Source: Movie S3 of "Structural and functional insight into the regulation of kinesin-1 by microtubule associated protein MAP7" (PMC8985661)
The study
The authors use cryo-electron microscopy and single-molecule fluorescence imaging of purified proteins, with no cells, to study how the microtubule-associated protein MAP7 binds microtubules and whether it affects motors that walk on them.

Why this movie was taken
It compares two motors across MAP7 concentrations. Six panels in grey scale. Top row, labelled K560: a constitutively active, truncated human kinesin-1 (residues 1-560), with no MAP7, 50 nM and 1 µM MAP7 from left to right. Bottom row, labelled DDR: the dynein-dynactin-BicDR1 complex, with no MAP7, 5 nM and 75 nM MAP7. The bright spots are taken to be fluorescently labelled motors; the text supplied does not say whether microtubules or MAP7 are also shown. The matching assays used 150 mM potassium acetate and 0.1% methylcellulose. Printed clock 0 to 199 s.4 s apart (inferred). Scale bar 16 µm.

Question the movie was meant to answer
Does the amount of MAP7 change how often, how far and how fast each motor moves along microtubules, and do the two motors respond alike?

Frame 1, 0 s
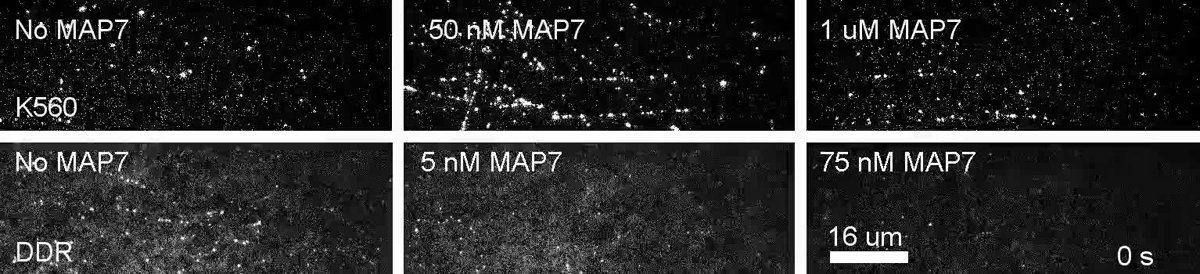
This is a reconstituted transport system: purified motors, with MAP7 added at different doses, on microtubules inferred here from motors lined up in rows. Kinesin-1 and dynein both convert ATP hydrolysis into steps along tubulin, kinesin toward the plus end and dynein toward the minus end. K560 lacks the autoinhibitory tail, so MAP7 effects should not require relief of that inhibition. In DDR, the adaptor BicDR1 joins dynein to dynactin, making a highly processive complex.

Other work shows that MAP7 binds along the microtubule, overlapping kinesin's footprint, while a separate region binds kinesin's coiled coil, a site K560 probably retains. MAP7 could therefore both recruit kinesin and obstruct it, with the balance depending on dose; dynein has no known equivalent tether.

At the start, K560 is sparse and scattered without MAP7, densely arrayed in rows at 50 nM, and less abundant at 1 µM though still in rows. DDR forms short rows without MAP7, fewer at 5 nM, and almost none at 75 nM. This fits biphasic control of kinesin and simple exclusion of dynein, but microtubule number may differ between panels, and one frame cannot separate walking motors from stuck ones or reveal speed and run length.

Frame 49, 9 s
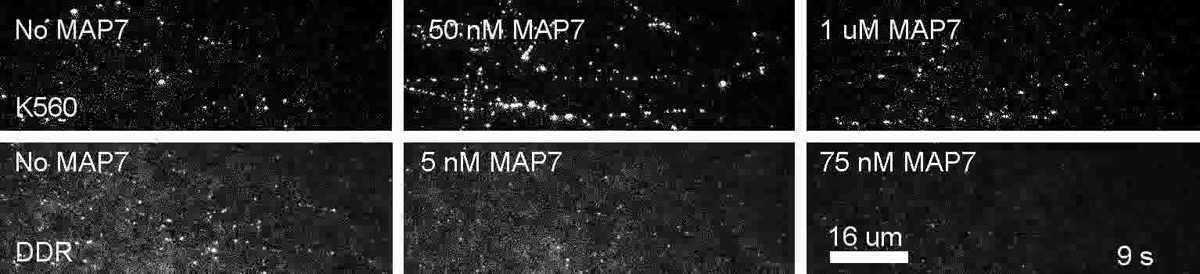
Kinesin-1 is already walking at every MAP7 dose, while MAP7 sets how many motors are on the tracks. At 50 nM, K560 stays dense because many motors step along each microtubule in the same direction, mostly at 0.6 to 0.8 µm/s, as new ones bind behind them. One bright spot stays fixed where motors on a short track come to rest, so it is probably a group held at that microtubule's plus end rather than a motor stuck anywhere. K560 at 1 µM is less abundant, with some motors creeping along the lower row and others fixed. Without MAP7 it is sparse but mobile, one bright particle gliding steadily at about 0.4 µm/s.

DDR without MAP7 behaves differently. The complexes in a diagonal file mostly hold their places; one creeps about 1 µm and is lost near 9 s, so the file thins mainly by release, although bleaching is possible. DDR stays scarce at 5 nM and almost absent at 75 nM, so the dose pattern was not a single-frame accident, though differing microtubule numbers could still contribute.

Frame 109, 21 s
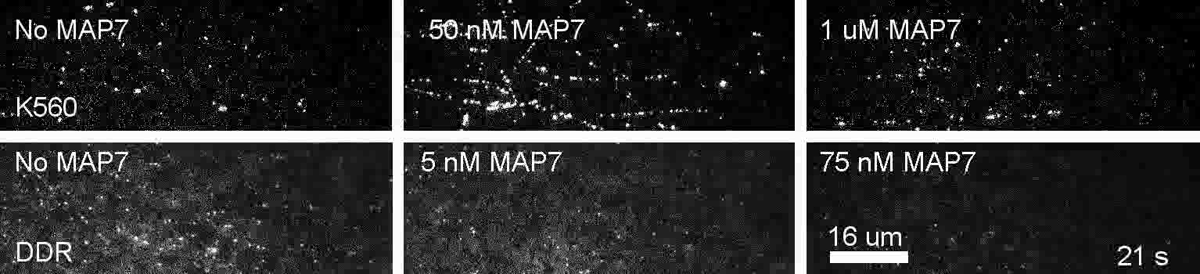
DDR without MAP7 can reuse a track quickly. On the diagonal microtubule that was nearly bare at 9 s, bound signal sweeps about 7 µm along the line between roughly 10 and 13.5 s, then halts and is still held until about 17 s before it is lost. Bleaching cannot refill a track, so binding followed by fast movement, a pause and release is the better reading. The apparent 2 to 3 µm/s is faster than other DDR runs here, so more than one complex may contribute; the evenly spaced file is probably one or two fast complexes with earlier positions kept by video compression.

K560 at 50 nM MAP7 keeps high occupancy as motors stream along a long row and a crossing row thins; the fixed bright spot persists. At 1 µM, K560 still populates rows, including a diagonal one, so binding is reduced rather than abolished. Without MAP7, K560 walks far despite being sparse: several single motors each cover 11 to 14 µm at about 1 µm/s. MAP7 is therefore not needed for long runs. DDR remains scarce at 5 nM and nearly absent at 75 nM, consistent with MAP7 obstructing dynein without recruiting it.

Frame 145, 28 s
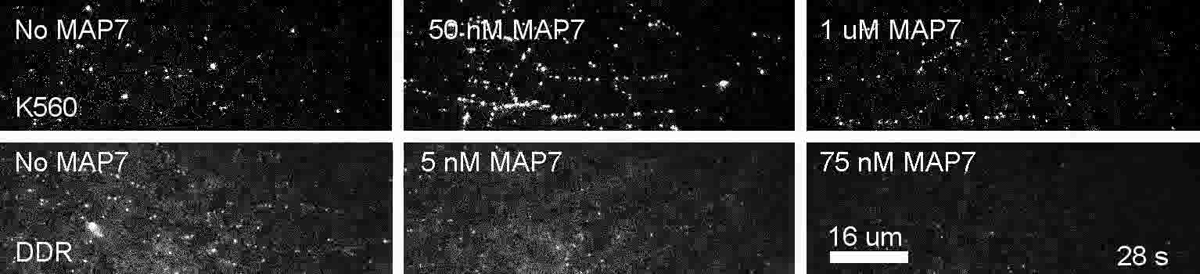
Without MAP7, DDR microtubules gain an unusually bright particle by 22 s, which is probably a cluster of several complexes or an aggregate, since it far outshines its neighbours. It holds position through 27 s while dimmer complexes around it keep rearranging, then stretches into an elongated spot at 28 s. That could be a second complex arriving beside it, part of it pulling away, or the start of movement; a stalled cluster says little about how DDR normally walks.

K560 at 50 nM MAP7 keeps high overall occupancy while redistributing among tracks: the far end of the long row loses motors, whereas a crossing row fills by about 24 s and stays populated. This fits motors walking one way along each track as others bind. At 1 µM, the diagonal row stays populated from 22 to 28 s, so high MAP7 still leaves kinesin usable binding sites. K560 without MAP7 stays sparse, yet the bright particle present from the start is still gliding, now more than 10 µm from where it began, and other single motors cross the field. DDR remains scarce at 5 nM and nearly absent at 75 nM.

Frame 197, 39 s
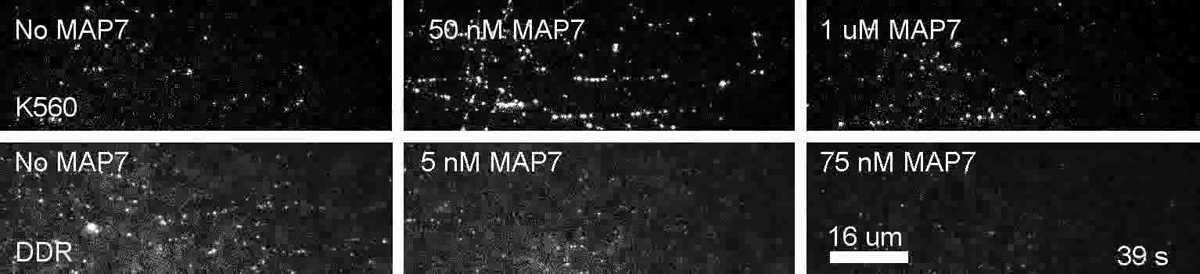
The bright DDR particle without MAP7 now looks like a nearly stalled cluster or aggregate. Its elongated shape at 28 s resolves into a main body with a dimmer neighbour beside it, and the body is still close to its landing place at 39 s. A second complex sitting alongside is the simpler reading. Dimmer complexes around it keep changing, including a loose diagonal file that is clearest around 36 to 37 s, so this particle does not represent the whole population.

K560 at 50 nM MAP7 still occupies the same main tracks, with motors advancing in one direction on each while new ones bind. At 1 µM, the diagonal row only thins after about 30 s, but the middle of the lower row loses about half its motors. Those that remain walk more slowly than at 50 nM, mostly 0.4 to 0.6 µm/s, and several do not move. Without MAP7, one K560 particle has been travelling since about 26 s at close to 1 µm/s, and pauses for several seconds near 35 s. DDR remains scarce at 5 nM and nearly absent at 75 nM.

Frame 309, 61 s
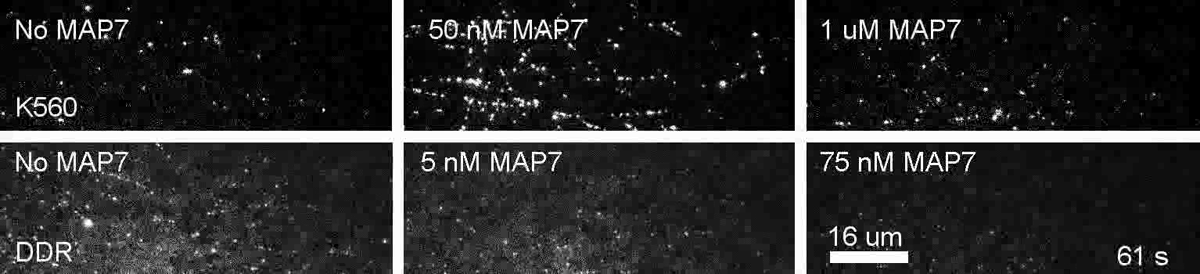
K560 at 50 nM MAP7 shows transport directly. On a steep track, a dense group of motors advances together from 43 to 50 s at about 0.8 µm/s, in the direction taken by almost every other motor on that microtubule, and by 54 s its upper part is mostly bare. A separate row fills from one end between 50 and 61 s as a mixed group of faster and slower motors advances along it. The parallel paths rule out staggered binding and release, so these are kinesins walking toward plus ends. Near the fixed bright spot, one motor reaches the end of its filament at about 46 s, continues onto the filament meeting it there, and walks on to the fixed spot by 59 s.

At 1 µM, the lower row is well occupied again at 43 s. Without MAP7, a K560 motor starts a run of about 27 µm at 1.1 µm/s near 43 s, so sparse binding does not mean short runs. The DDR cluster without MAP7 has not been quite still: by 61 s it has crept about 1 µm along its microtubule, the way most DDR on that filament moves. DDR is still scarce at 5 nM and nearly absent at 75 nM.

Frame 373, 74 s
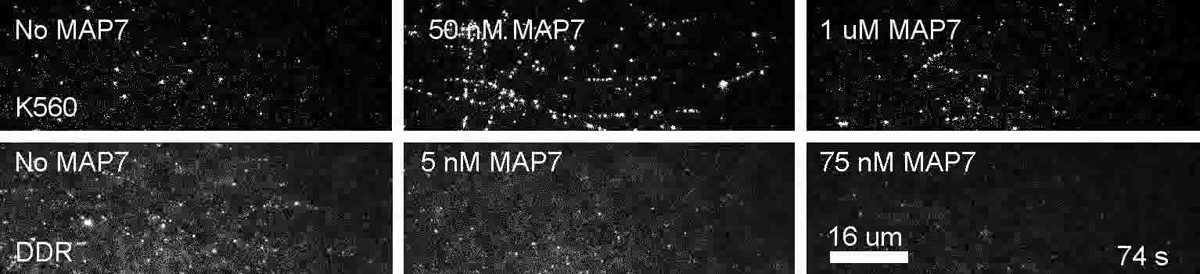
DDR without MAP7 now gives one of its clearest walks. On the diagonal microtubule, a leading complex advances about 6 µm from 65 to 72 s, close to 1 µm/s, past several complexes that hold their places behind it, and these stationary complexes make much of the apparent file. The walk runs opposite to the sweep at 10 to 13 s. Since DDR is expected to move only toward minus ends, the line probably holds two antiparallel or crossing filaments. Elsewhere a single complex crosses about 10 µm at 1.5 µm/s between 60 and 67 s. At 5 nM, one complex also covers about 4 µm at 0.9 µm/s between 65 and 70 s, so binding is rare but those that engage can still walk fast. The DDR cluster keeps only a slow creep.

K560 at 50 nM MAP7 loads the short track beside the fixed spot by 74 s as motors walk toward that spot. At 1 µM, kinesin repopulates a diagonal row as the lower row thins. Without MAP7, K560 runs of 9 to 11 µm at about 1.1 µm/s continue, though few motors are bound. DDR at 75 nM stays nearly absent.

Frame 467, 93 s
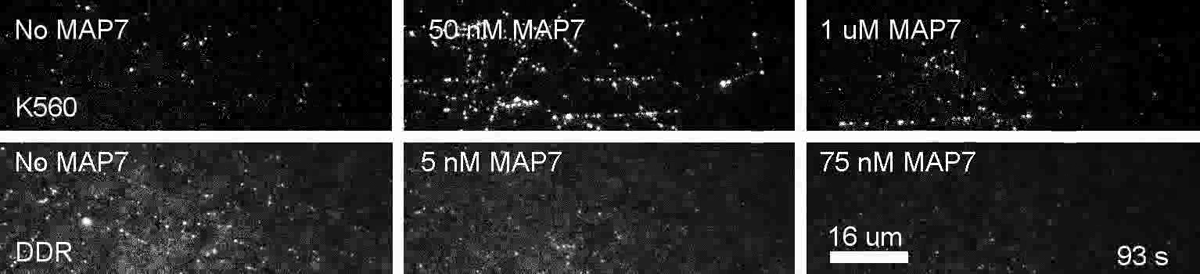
K560 at 50 nM MAP7 passes between microtubules. Two motors, one behind the other, walk to the end of one filament, turn through roughly a right angle onto the filament meeting it, reach that one's end at about 84 to 88 s, and continue along the short track toward the fixed spot with their spacing kept. Separate loading would not preserve it, so switching at a junction is the better reading, although a sharply kinked filament could look similar. Motors arriving this way and by direct binding make the fixed spot brighter by 93 s, as expected for a pile-up at a plus end. A dense stretch elsewhere could be crowding or overlapping filaments.

At 1 µM, the lower row regains motors from about 80 s and carries them along much of its length by 90 to 93 s, as the diagonal row thins. Without MAP7, at least one K560 spot stays put throughout, probably a stuck motor, while another motor crosses about 25 µm at 1.1 µm/s. DDR without MAP7 forms a bright pair at 77 s that is dispersed by 80 s, fitting rapid passage or release, while the cluster persists. DDR shows only a few spots at 5 nM and remains nearly absent at 75 nM.

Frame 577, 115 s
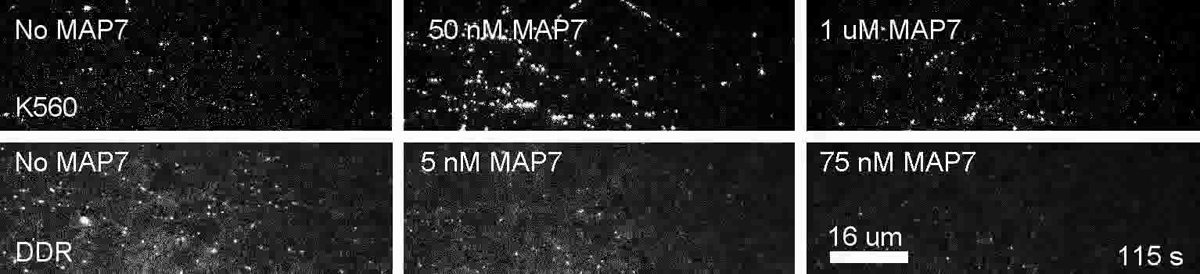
K560 at 50 nM MAP7 loses much of its plus-end pile-up. The fixed spot is brightest from about 93 to 100 s as motors keep arriving along the short track, then drops by roughly two thirds between 100 and 105 s and stays dimmer. Such a quick loss fits release of a group from the microtubule end better than gradual bleaching. The short track then carries few motors, while an outlying diagonal track is densely beaded by 115 s and the crowded stretch persists, so loading continues with little change in overall occupancy.

At 1 µM, the lower microtubule falls from about 14 motors to 8 by 110 to 115 s. Its motors walk toward the end that becomes bare, so they probably ran off or detached there faster than new ones bound upstream; chance gaps between few arrivals would also do this. Without MAP7, K560 remains sparse but several motors run 10 to 20 µm.

DDR without MAP7 reuses one diagonal track, with a short file at 96 s and another on about the same line at 111 to 115 s. A bright elongated pair at 100 s has gone by 104 s, while the cluster persists. DDR with MAP7 stays scarce.

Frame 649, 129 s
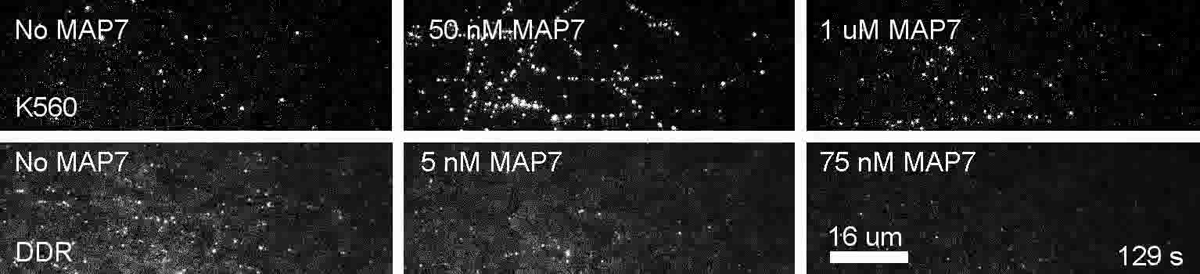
The bright DDR cluster leaves its microtubule after roughly 100 s. It was never quite fixed: over that time it crept about 2 µm along the filament, near 0.02 µm/s, in the direction most DDR takes there, which should be toward the minus end. It shows no clear dimming beforehand. In its last second it moves about 0.7 µm the same way, then vanishes between 124.0 and 124.4 s with no comparably bright particle nearby. That fits release of the whole cluster, perhaps as the last weak contacts holding it back gave way, better than bleaching of many dyes or continued walking. Dimmer DDR complexes again form a diagonal file around 124 s that has mostly dispersed by 129 s.

K560 at 1 µM MAP7 reloads its lower microtubule, with the end nearly bare at 115 s carrying motors again by 127 to 129 s, and single motors begin long runs there and on another track at about 0.45 µm/s. At 50 nM, a track crossing the steep ones becomes beaded between 124 and 129 s. DDR at 5 nM shows a short row at 129 s, the start of a fast run, so exclusion is incomplete; at 75 nM it remains nearly absent.

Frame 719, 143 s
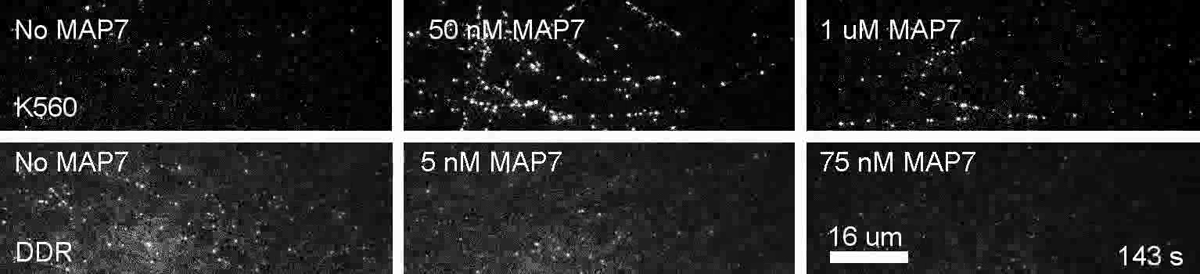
DDR without MAP7 assembles another file on a diagonal microtubule, but this one lasts longer than its predecessors. It is in place by 136 s, persists at 139 s and is thinning by 141 s, with a few spots left at 143 s. Its far end advances only about 2 µm, while at least one spot holds position for some 7 s, so paused complexes are mixed with moving ones. On the microtubule vacated by the cluster, a dim complex walks several micrometres in the direction the cluster had crept. At 5 nM, the row seen around 129 to 134 s is a single run of nearly 5 µm at 0.9 µm/s, so a complex that gets onto MAP7-treated tracks can still move fast; at 75 nM DDR stays nearly absent.

K560 without MAP7 has a bright spot that creeps about 1 µm to the end of its filament from 132 to 140 s, then disappears. Other motors run freely, including one that starts near 140 s at about 1 µm/s. At 50 nM, several tracks remain densely loaded; at 1 µM, the diagonal row refills by about 139 to 141 s, and a motor continues along the lower row at about 0.45 µm/s.

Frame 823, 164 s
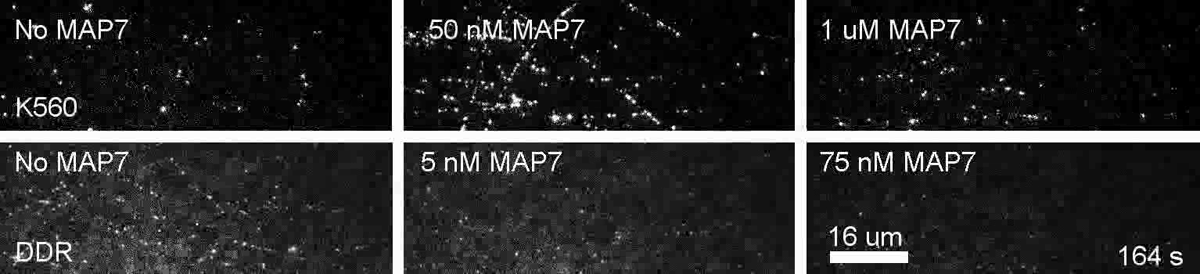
K560 without MAP7 makes another long run, easy to follow because the particle is bright and isolated. It glides along a nearly straight path from about 145 to 160 s, covering roughly 12 µm at 0.8 µm/s, then stops and is still there at 164 s. It halts at the end of the filament, where almost all other motors on this track are also heading, so this fits walking to the plus end and being held there, perhaps as several motors given its brightness. As in earlier runs, unaided kinesin walks far; its main limitation is infrequent binding. Other spots hold position throughout and are probably stuck.

At 50 nM MAP7, a dense group of motors advances along a diagonal track at about 0.8 to 0.9 µm/s, its first members nearing the far end by about 160 s, while the long lower row stays steadily loaded. At 1 µM, one motor keeps walking down the lower row at 0.45 µm/s, roughly half the speed of the run without MAP7, and the diagonal row is well filled near 155 to 159 s.

DDR without MAP7 holds a bright elongated pair from 147 to 154 s that is gone by 157 s, so some complexes pause before leaving. DDR with MAP7 remains scarce at 5 nM and nearly absent at 75 nM.

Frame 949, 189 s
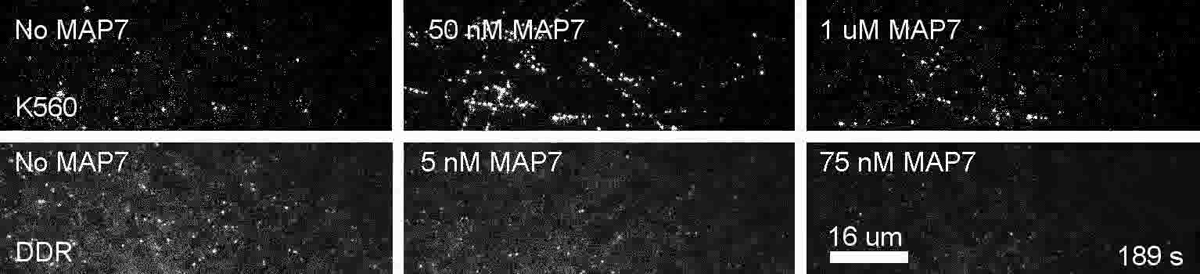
DDR without MAP7 now shows that many bound complexes are not walking. At least one spot holds its place for the whole 25 s, and another, isolated near the upper tracks, stays from 164 to 176 s and is gone by 181 s. These are probably paused or inactive complexes, or motors stuck to the surface. Around them, short files and pairs form and disperse within about 4 s, fitting brief binding or fast passage. DDR occupancy therefore overstates active transport. At 5 nM, a short row near 176 s is gone by 181 s; at 75 nM, almost nothing binds.

K560 without MAP7 still has the bright particle that walked to its filament's end at about 160 s, now parked there, and near 185 s another motor sets off along the same filament toward it at about 1.1 µm/s. Two other motors are in the middle of runs of 20 µm or more. At 50 nM, the steep track is beaded at 185 s but mostly bare by 189 s as a group walks through, and the row beyond the fixed spot stays loaded. At 1 µM, the lower row holds a steady 9 to 10 motors, one of which has walked more than 20 µm since about 125 s at 0.45 µm/s.

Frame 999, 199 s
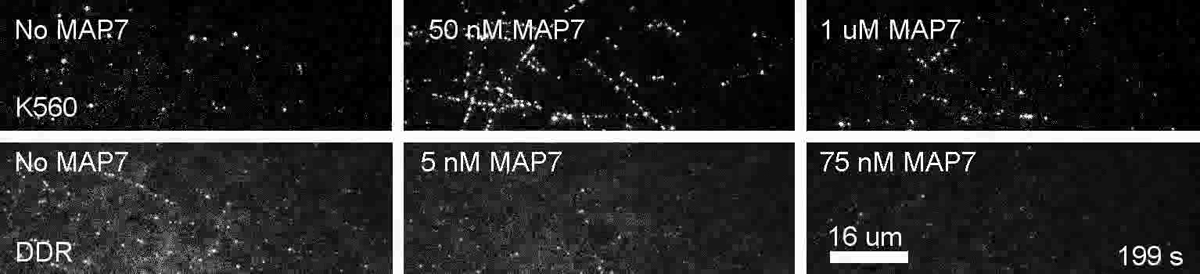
At 50 nM MAP7, K560 keeps streaming along the same microtubules to the end, so recruitment still keeps pace with loss. The steep track that was mostly bare at 189 s is beaded again by 196 s, and the long diagonal becomes nearly continuous. The crowded stretch resolves into separate crossing files, favouring overlapping filaments over a jam. At 1 µM, the diagonal and lower rows keep about the same number of motors. DDR without MAP7 ends with a file about 15 µm long; two of its spots were already holding position while others appear within the last 2 s or so, so it probably mixes paused and fast complexes. With MAP7, DDR stays scarce.

Over the whole movie, MAP7 changes more than kinesin number. Run starts per length of filament rise about five- to sixfold at 50 nM and stay about twofold raised at 1 µM, while median walking speed falls from about 0.8 µm/s without MAP7 to 0.7 and then 0.5 µm/s. Runs longer than 10 µm occur at all three doses but are least common at 1 µM, where more motors stand still. Kinesin control is therefore biphasic in number and steadily slowing in speed, whereas DDR only loses binding; too few DDR runs remain with MAP7 to compare their speeds.

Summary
MAP7 sets how many motors occupy microtubules and, for kinesin, how fast they walk. K560 is sparse without MAP7, about six times denser along its filaments at 50 nM and intermediate at 1 µM. DDR is most abundant without MAP7, scarce at 5 nM and nearly absent at 75 nM. From other work, MAP7 recruits K560 through its stalk (PMC5902456, PMC6446838) and is thought to overlap the kinesin footprint on tubulin, so it can both recruit and obstruct; dynein has no known equivalent tether.

K560 walks one way along each filament at every dose. Without MAP7, few motors bind, but single runs reach 27 to 33 µm. At 50 nM, streams of motors move at about 0.7 µm/s, some pass from one filament to another, and a group held at one filament end builds up by 93 s and is largely lost between 100 and 105 s. At 1 µM, motors are slower and more of them stand still. DDR without MAP7 mixes walks, mostly near 0.4 µm/s with a few at 1 to 1.5 µm/s, and many paused complexes; one bright cluster creeps about 2 µm from 22 s until its loss at 124 s.

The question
The movie answers much of this for kinesin. Run starts are about 1.5, 8.5 and 3.1 per 10 µm of filament per minute at 0, 50 nM and 1 µM MAP7. Median speed falls steadily, about 0.8, 0.7 and 0.5 µm/s. Mean observed run length is about 7, 5.5 and 4 µm, but filament ends and crossing paths cut runs short, especially at 50 nM, so only the shortening at 1 µM is suggestive. Traffic marks at least as much filament without MAP7 as at the other doses, so its low kinesin count is not for lack of tracks. An earlier study with 5 nM MAP7 also saw more K560 landing and somewhat slower K560 (PMC5902456), whereas another found that MAP7 did not slow it significantly (PMC6446838).

DDR responds differently: its binding only declines. At 5 nM a few complexes still run 4 to 5 µm at 0.9 µm/s, so those that engage can walk normally, but too few remain to compare speeds, and at 75 nM filaments can hardly be traced. Earlier work found little effect of 5 nM MAP7 on a BicD2 complex (PMC5902456) and slightly fewer landings of a TRAK complex at 5 to 10 nM (PMC10011603), so BicDR1 complexes or these conditions may be more sensitive. The doses differ between motors, and this is one field per condition; labelled microtubules and repeats would be needed.

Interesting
First, at 50 nM MAP7, K560 motors reaching one filament's end continue onto the filament meeting it, at about 46 s and again at 84 to 88 s, with spacing kept. MAP7's hold on the stalk might help a motor bridge the junction, though a two-headed motor might do so unaided. I am fairly sure the paths are continuous and less sure there are two filaments rather than one sharp kink. Labelled microtubules, and counts of switching with and without MAP7's kinesin-binding region, would test this.

Second, the DDR cluster creeps at about 0.02 µm/s for 100 s, moves about 0.7 µm in its last second and vanishes by 124.4 s. Active dyneins may have been pulling against inactive or stuck ones that finally let go. I am confident of the creep and the loss, less so of the cause. Counting dyes and measuring clusters of known composition would test this.

Third, DDR complexes without MAP7 spend roughly three quarters of their bound time nearly still, some holding position for 25 s or more while neighbours come and go. They could be inactive dyneins, incomplete assemblies or motors stuck to glass. I am fairly sure they are stationary. Three-colour labelling of dynein, dynactin and BicDR1, with microtubule-free controls, would separate these.

